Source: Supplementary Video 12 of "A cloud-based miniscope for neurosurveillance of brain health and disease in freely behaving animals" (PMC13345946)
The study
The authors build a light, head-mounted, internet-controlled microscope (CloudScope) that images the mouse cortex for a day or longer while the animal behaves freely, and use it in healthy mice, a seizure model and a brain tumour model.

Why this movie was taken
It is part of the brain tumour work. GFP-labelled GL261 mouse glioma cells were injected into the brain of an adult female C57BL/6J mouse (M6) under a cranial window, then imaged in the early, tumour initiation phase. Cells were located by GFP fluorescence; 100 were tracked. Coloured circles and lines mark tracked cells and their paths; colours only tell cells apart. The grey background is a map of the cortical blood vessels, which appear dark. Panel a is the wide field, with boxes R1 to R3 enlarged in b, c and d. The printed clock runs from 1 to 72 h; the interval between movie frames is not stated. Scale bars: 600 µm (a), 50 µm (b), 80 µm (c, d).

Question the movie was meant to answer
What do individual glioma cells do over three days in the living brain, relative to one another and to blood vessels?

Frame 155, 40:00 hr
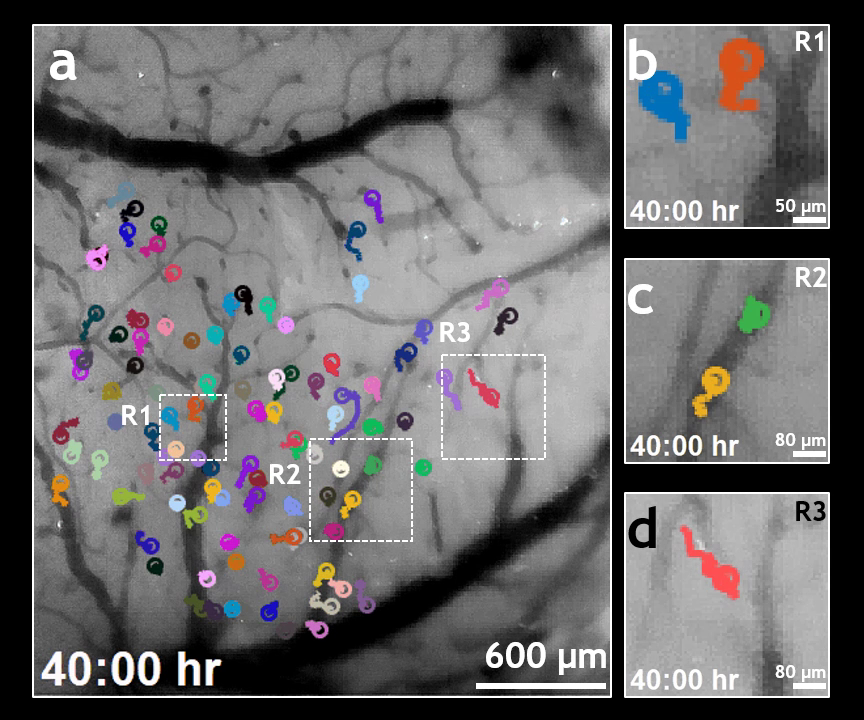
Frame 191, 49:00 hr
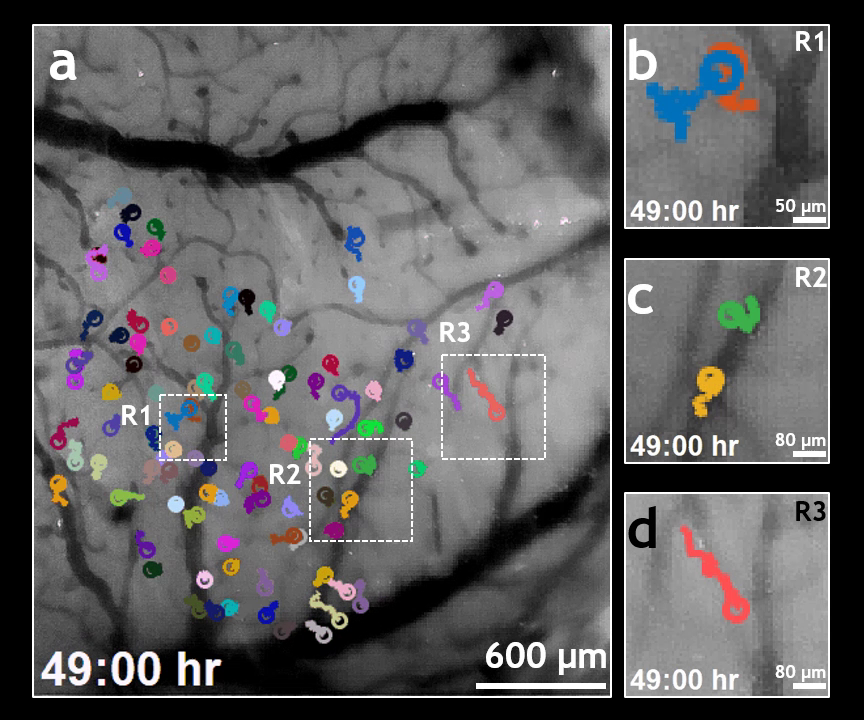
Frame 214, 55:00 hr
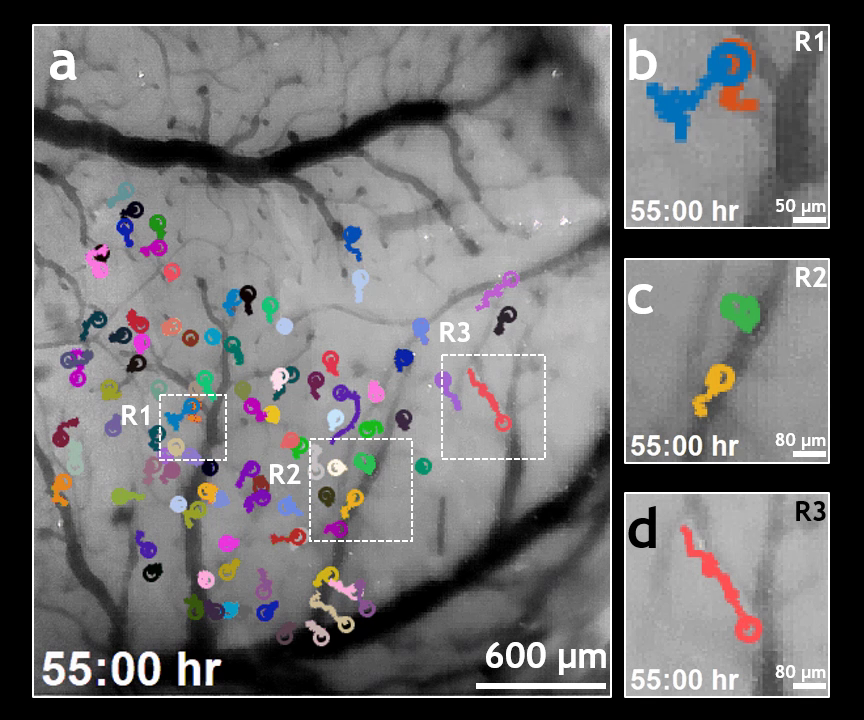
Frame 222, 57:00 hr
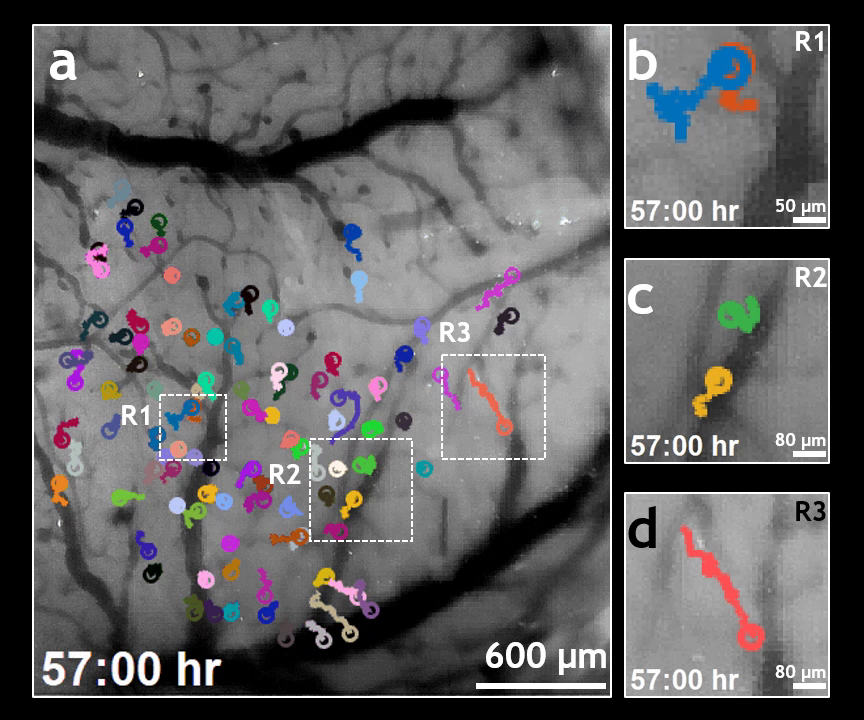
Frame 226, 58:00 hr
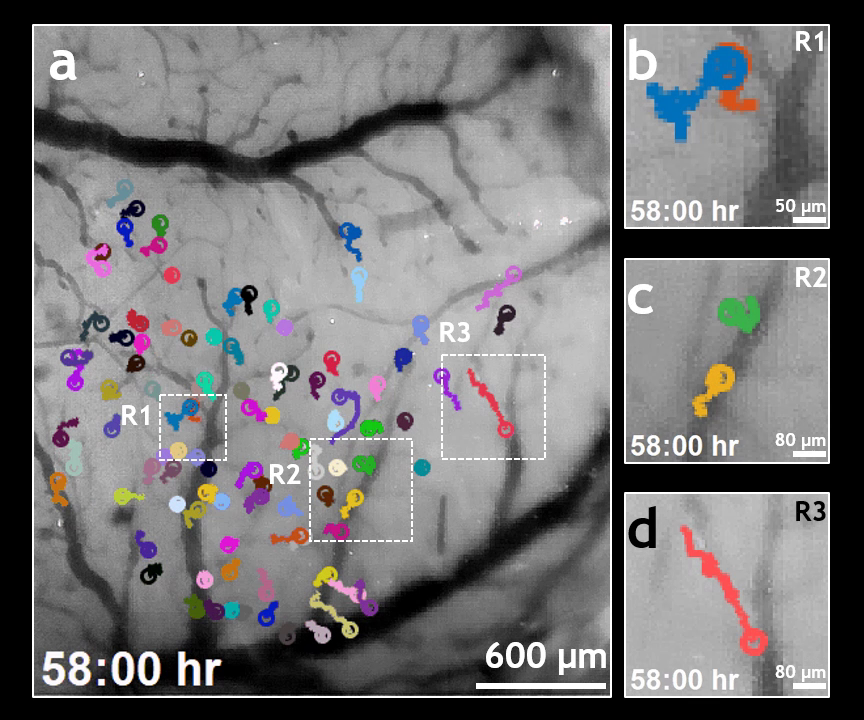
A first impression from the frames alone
Several cells form near-parallel streams toward one large vessel. Seen: neighbouring cells leave roughly parallel oblique paths that end at or over this vessel, one moving about 250 µm, while cells elsewhere stay within about 100 µm. The vessel itself does not move away. Inference: a local gradient, an aligned substrate or follow-the-leader movement could give a shared heading. The group crosses tissue to reach the vessel rather than first tracking along it, which suggests recruitment and guidance may be separate steps.

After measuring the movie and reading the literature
A few tumour cells head for a vein
Eight tracked glioma cells at the lower edge of a young mouse brain tumour drift outward in a loosely shared direction, four of them ending at or over a large vessel, and their direction fits general outward spread at least as well as attraction to that vessel.

Six of eight tracked cells below R2 move 88-257 µm toward the large vessel over 72 hours, and four of eight end at or over it (end positions against the edge are my reading). Only four of eight have roughly parallel raw headings. Cells elsewhere are not confined: 20 of 57 exceed 100 µm. The observation is partly right.

The evidence for an unusual alignment is fragile. In the tracks as drawn it is no better than the best neighbourhood expected by chance (p = 0.39). After removing local vessel drift it rises from 0.76 to 0.92, with p about 0.002, and stays at p = 0.002-0.012 with other drift settings. But three end points, including the longest path, were read by eye; without those cells p is 0.19 with five cells. The group was also picked because it looked aligned, and 35 or so cells could not be measured.

The background matters. Vessel patches shift up to 80 µm, mostly upward but near zero at lower left, and the near edge of the large vessel moves 28-65 µm toward the cells. Drift mainly opposes the group, so it does not create the approach, but it contributes to circles ending over the vessel. At the top of the field it explains about 40% of the upward movement. The paper itself states residual misalignment of about 50 µm.

The cause is untested. The headings fit the direction away from the tumour centre (mean cosine 0.95) at least as well as the direction to the vessel (0.89). Outward spread elsewhere is weak (21 of 31 outer cells, p = 0.07), so neither reading is secured. A branch vessel passes through the starting area, so a sequence of recruitment first and guidance later is not shown. Fig. 5a shows bright mottling across this vessel at 72 h but not at 1 h, so fluorescent material did come to lie there, by migration, growth or both.

There is no repeat: two other movies lack this vessel, as does Fig. 6, and the second animal shows no similar group by eye.

The paper draws these tracks without analysing direction in the passages and panels I saw. Outward bias at glioma edges and one-direction groups are known from live imaging. What remains is one small case in one mouse, plus a caution that directions in this movie need local registration.

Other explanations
1. Attraction to the vessel, or an aligned substrate. For: corrected alignment of all 8; 4 of 8 end at or over it. Against: radial fits as well; a branch vessel runs through the starting area into the large vessel, so crossing tissue first is not established. About 20%.
2. Identity swaps or a brightening or proliferating front followed by the tracker. For: dense, brightening fluorescence at about 7 µm resolution. Against: paths grow in small steps. No raw fluorescence of this area to test it. About 15%.
3. Tissue drift or registration. For: drift of up to 80 µm; shared hourly jumps of about 10 µm; the vessel edge moves toward the cells, so helps put circles over it. Against: drift is mainly upward, against the group. Late rightward drift of about 2-4 px adds to the obliqueness. As main cause about 5%.
4. Chance or selection of an eye-catching corner. For: raw p = 0.39, and p = 0.19 without eye-read cells. About 5% for the movement itself, more for the claim of unusual alignment.
Follow-the-leader: no retraced path was seen by eye; not measured.

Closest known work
Nearest opened: PMC6375955 (passages). Intravital tracking at glioma borders: leader cells more often move away from the core (74%), perivascular leaders more so, and leader and follower headings are not correlated. Same: outward movement at the edge. Differs: human cells, at most 13 h.
PMC9232499 (opened, passages): flocks, streams and swarms in explants and in vivo, including perivascular streams and invasion without existing structures. A one-direction group would be a flock. Differs: hours, established tumours.
Abstracts only: PMC5341257 (CXCR4 and migration toward brain endothelial cells) and PMC5602046 (collective strands); PMC6818150.
Left as new: one group of 8 GL261 cells followed for 72 h soon after inoculation beside one large vessel; no new mechanism.

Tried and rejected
First tracker jumped between circles, replaced by a path-optimising one with poor tracks dropped. A drift script gave no output and was rerun. Drift as the sole source was rejected. 'Elsewhere within 100 µm' was rejected. My earlier statement that upward tracks at the top are largely drift was too strong: drift is about -47 of -116 µm there. My earlier use of the whole bottom margin as support was circular, since 8 of its 13 cells are the group. One last literature search was refused.

